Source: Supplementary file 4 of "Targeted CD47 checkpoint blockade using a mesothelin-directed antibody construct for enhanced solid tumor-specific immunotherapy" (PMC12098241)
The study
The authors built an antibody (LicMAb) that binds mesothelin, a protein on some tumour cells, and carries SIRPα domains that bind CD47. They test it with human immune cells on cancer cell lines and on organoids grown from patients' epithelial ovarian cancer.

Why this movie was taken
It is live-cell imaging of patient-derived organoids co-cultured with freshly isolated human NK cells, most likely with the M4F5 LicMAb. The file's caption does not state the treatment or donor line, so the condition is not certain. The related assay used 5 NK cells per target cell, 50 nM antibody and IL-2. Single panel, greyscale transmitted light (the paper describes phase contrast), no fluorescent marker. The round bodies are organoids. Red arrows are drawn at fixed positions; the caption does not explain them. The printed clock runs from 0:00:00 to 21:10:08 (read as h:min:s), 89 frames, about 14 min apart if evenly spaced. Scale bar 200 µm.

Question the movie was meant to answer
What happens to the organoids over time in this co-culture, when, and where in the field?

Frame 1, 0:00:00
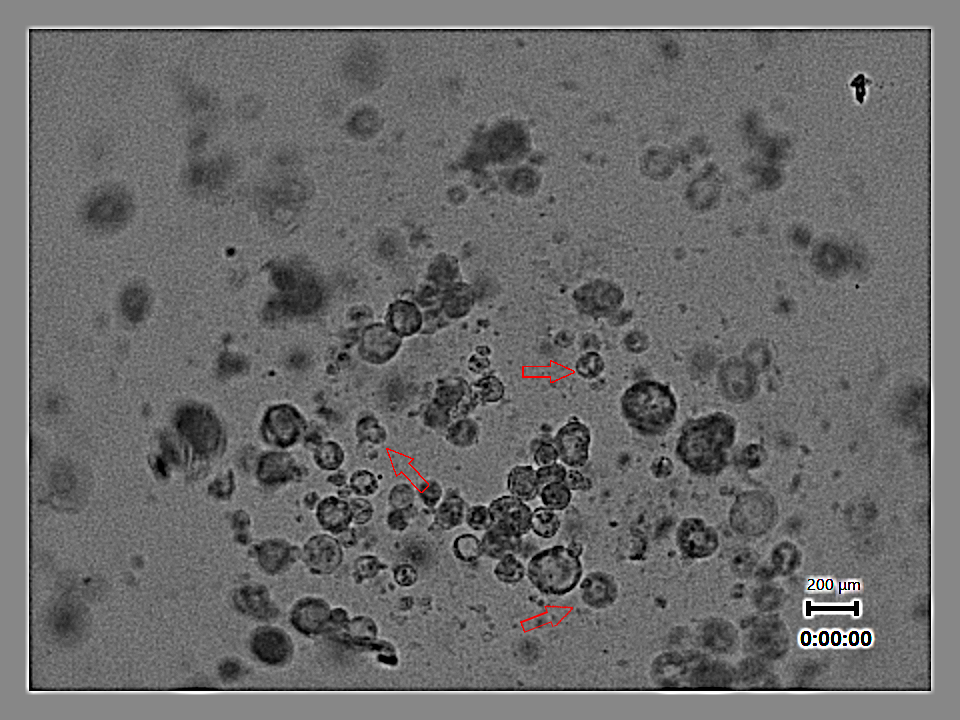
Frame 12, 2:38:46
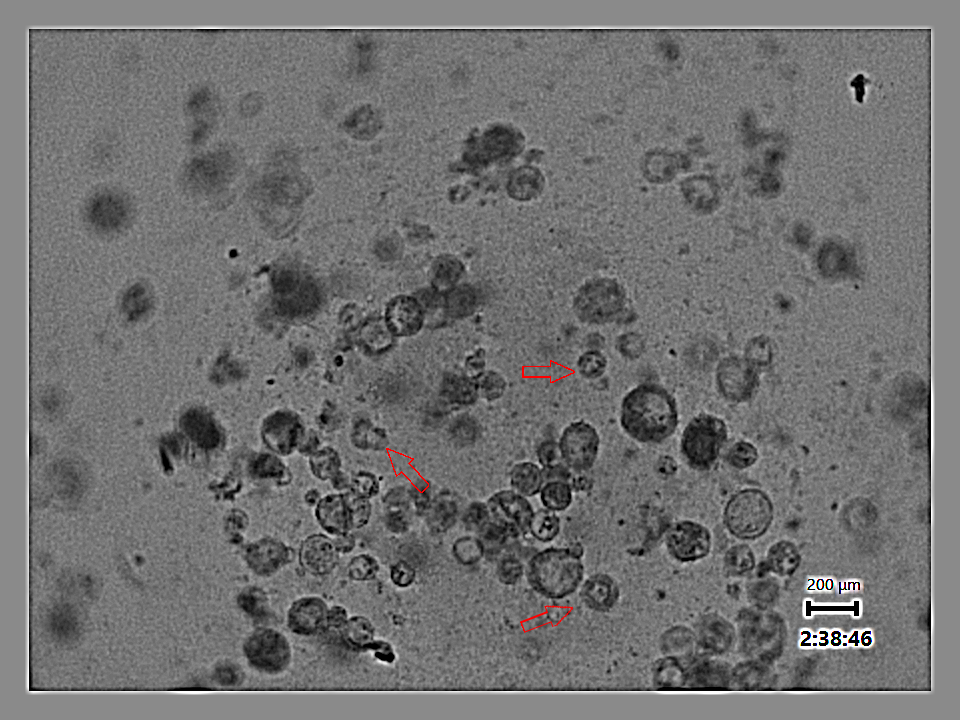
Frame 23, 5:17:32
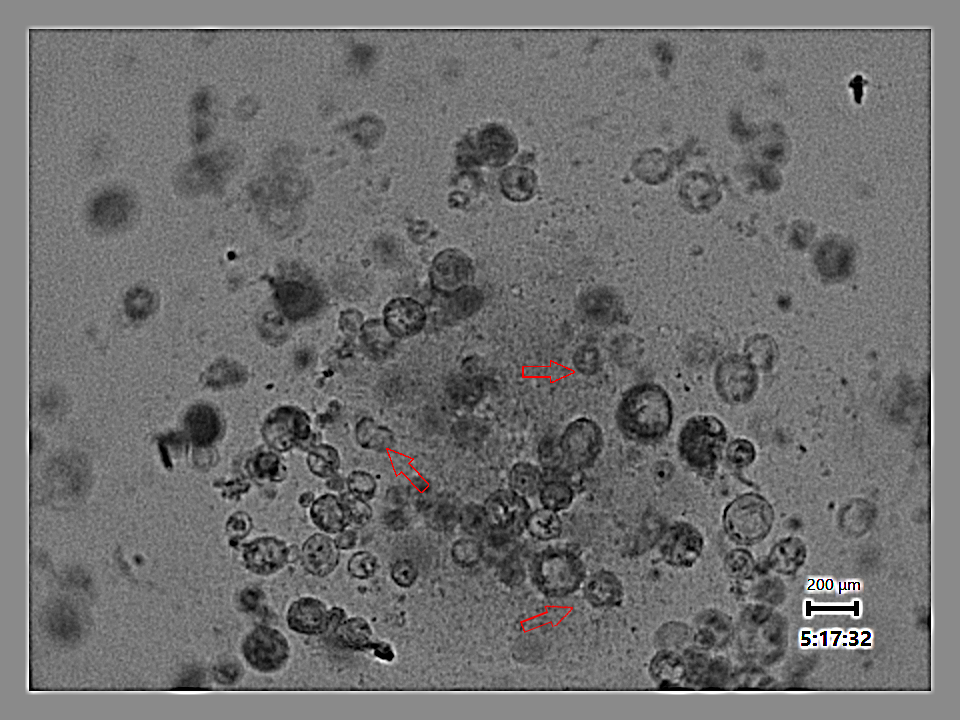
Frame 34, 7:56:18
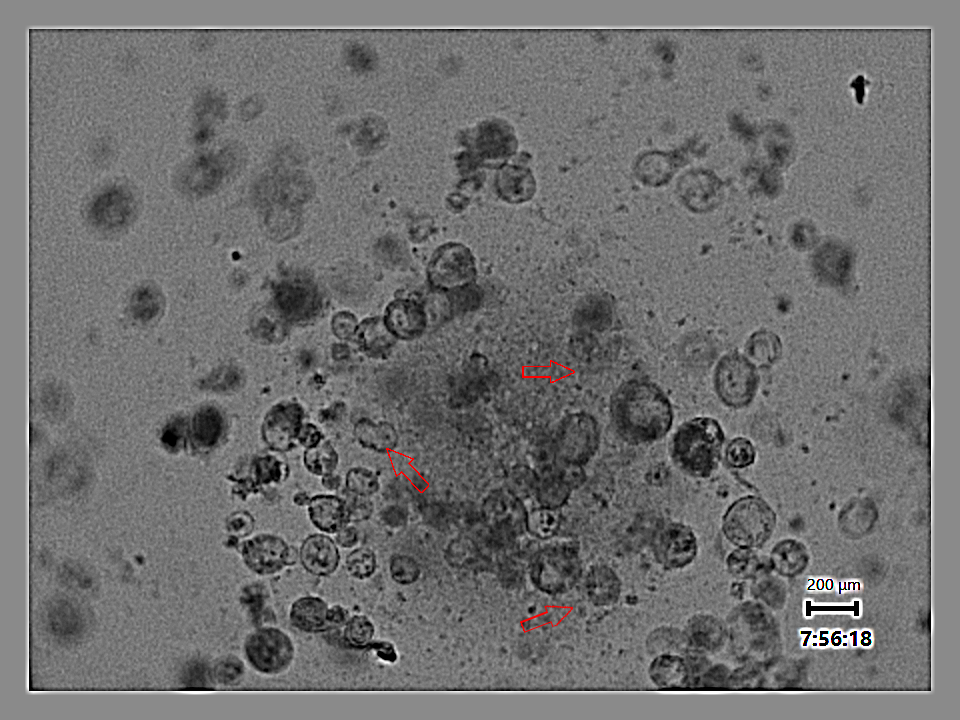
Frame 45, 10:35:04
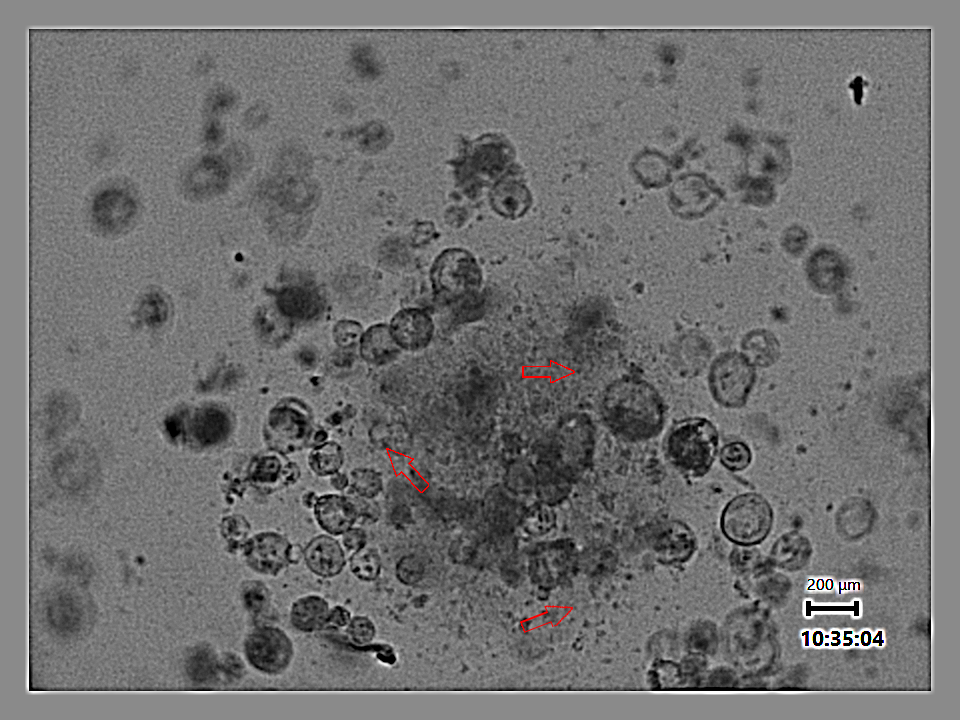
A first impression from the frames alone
Granular haze starts at one focus, spreads for under 3 h, then stops spreading and only thickens. Seen: the haze appears in the organoid-poor centre at about 1:10 to 1:40, reaches most of its extent by about 4:00 and then mainly darkens until about 10:30. Inference: if it is NK cells, a single focus and an arrested edge suggest swarm-like recruitment or homotypic clustering rather than independent random encounters with targets. Settling of added cells to the well centre is a strong rival explanation. A companion movie of unknown condition reportedly forms a similar haze, so it may be generic to the co-culture.

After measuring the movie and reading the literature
Added immune cells pile up at well centre
The dark granular patch is real, but in this movie it darkens over its whole area at about the same time with no measurable spread from one point, and the paper's own figure shows a similar central disc whenever natural killer cells are added, even without antibody.

What cannot be tested comes first. The cells are unlabelled, the treatment is not stated, and there is no NK-only, fixed-cell or bead control. So what the haze is made of, and what drives it, is inference.

A granular haze does form in the middle of the organoid field. It is visible by about 1.4-2.4 h, has nearly its full outline by 4-5 h and then mainly darkens. It appears in both movies that are long enough.

The dynamic claim does not hold in this movie. If the haze spread from a focus, outer positions should start later. Fitted start times are 0.5, 0.5 and 0.0 h from centre to rim over 81 tiles, and measuring from the left organoid cluster instead gives the same answer. Planted spreading taking 1 or 3 h per 250 pixels was recovered as a clear positive slope. A single fixed dome that gains contrast predicts the growing visible area closely until about 4 h. The apparent spread is a faint, centre-heavy patch crossing the threshold of visibility. Two measurements lean the other way: at frames 5-7 the half-radius was smaller and the whole-field centroid lay further left. Both rest on 2.5-4 grey levels, and the centroid shift vanishes when only the haze region is used. Spread within the first hour, or faster than my controls, remains possible. The same test fails its controls in the companion movie, so this verdict covers one movie.

The source paper largely accounts for the haze. In Figure 6b a central disc or clump is present in 5 of 5 panels with NK cells, including NK cells alone and isotype, and in 0 of 1 panel without them, one image each. The simplest reading is that added NK cells gather and pack at the low point of the well. The hours-long darkening is slow for settling alone, so crawling, NK-NK adhesion and later debris may add to it. Recruitment like the swarming shown for labelled T cells is not excluded, because cells drawn inward need not make an outward front, but nothing here points to it. Elsewhere NK placement among organoids is already known to depend on seeding.

A side result: surrounding organoids converge by 10.6% at 20 h here against 3.1% in the companion. With one movie of each and unknown conditions, it is only a lead.

Verdict: real haze, spread unsupported, probably an ordinary cause, endpoint already pictured in the paper.

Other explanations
Swarm-like recruitment, about 8%. For: slow accumulation; the centre gains longest; inward recruitment to a centre need not give an outward front, so the absence of spread does not by itself exclude it. Against: no focus found; darkening shows no accelerating phase (inner gain 2.8, 3.3, 3.0, 4.0, 4.0 grey levels in successive windows of about 1 h, a check, at most a mild rise); similar discs without antibody in Fig. 6b. Direction of single cells was not measured.

Homotypic, IL-2-dependent clustering: about 8% as main cause, about 30% as a contributor after settling. For: IL-2 in the related assay; narrowing profile. Against: does not by itself explain one smooth disc at the field centre. No NK-only well.

Debris as the main source, about 5%. For: the paper reports debris with LicMAb; clumps appear late. Against: haze starts by 1-2 h while organoids look intact, and Fig. 6b has the disc without antibody.

Focus, illumination or export artefact, under 4%. Against: local granular texture, two movies, background subtracted. For: background shifted 108.5 to about 120 and the export is edge-filtered, so darkness is only semi-quantitative.

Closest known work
Nearest: PMC12098241 (source; passages and Fig. 6 opened). Same assay, same kind of central disc at 24 h with NK cells. Left as new: only the time course (onset 1-2 h, outline by 4-5 h), which is descriptive.

PMC10375290 (passages opened): live imaging of NK cells with pancreatic organoids and ADCC antibodies; NK cells lay at different depths in pre-solidified 10% BME, and plates were briefly centrifuged to place cells in one plane. Same: placement depends on seeding. Differs: no central haze described in the passages read.

PMC7669268 (passages opened): labelled cytotoxic T cells swarm through CCL3/CCL4, tested against random-search simulations. Differs: T cells, tracked; no such evidence here.

PMC5225448 (passages opened): NK clusters share IL-2; microwells, signalling readout.

PMC3945532 (passages opened): single-cell migration of resting and IL-2-activated NK cells; sparse cells in microwells.

PMC11850476 (passages opened): PBMCs surround and disrupt organoids. PMC12520373 (opened, keyword search returned nothing on well shape or settling).

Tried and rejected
Outward spread from the centre or from the left organoid cluster: not found in the main movie, with planted-spread controls recovered and a search over 81 foci. Rank test for off-centre spread: too weak on its own (planted rho 0.12-0.22). Start-time test in Supplementary file 3: discarded, its controls failed (planted disc rho only 0.34). Whole-frame registration: contaminated by fixed overlays, not used. Display drift: found and subtracted. Single-granule tracking: not attempted (cells a few pixels wide, 14 min apart). Outer-ring fade in Supplementary file 3 as proof of inward migration: not relied on, the export is filtered. Supplementary file 2 as an early control: darkening at 43 min 1.37, against 1.63 (main) and 2.99 (file 3) grey levels; does not separate it from the others.

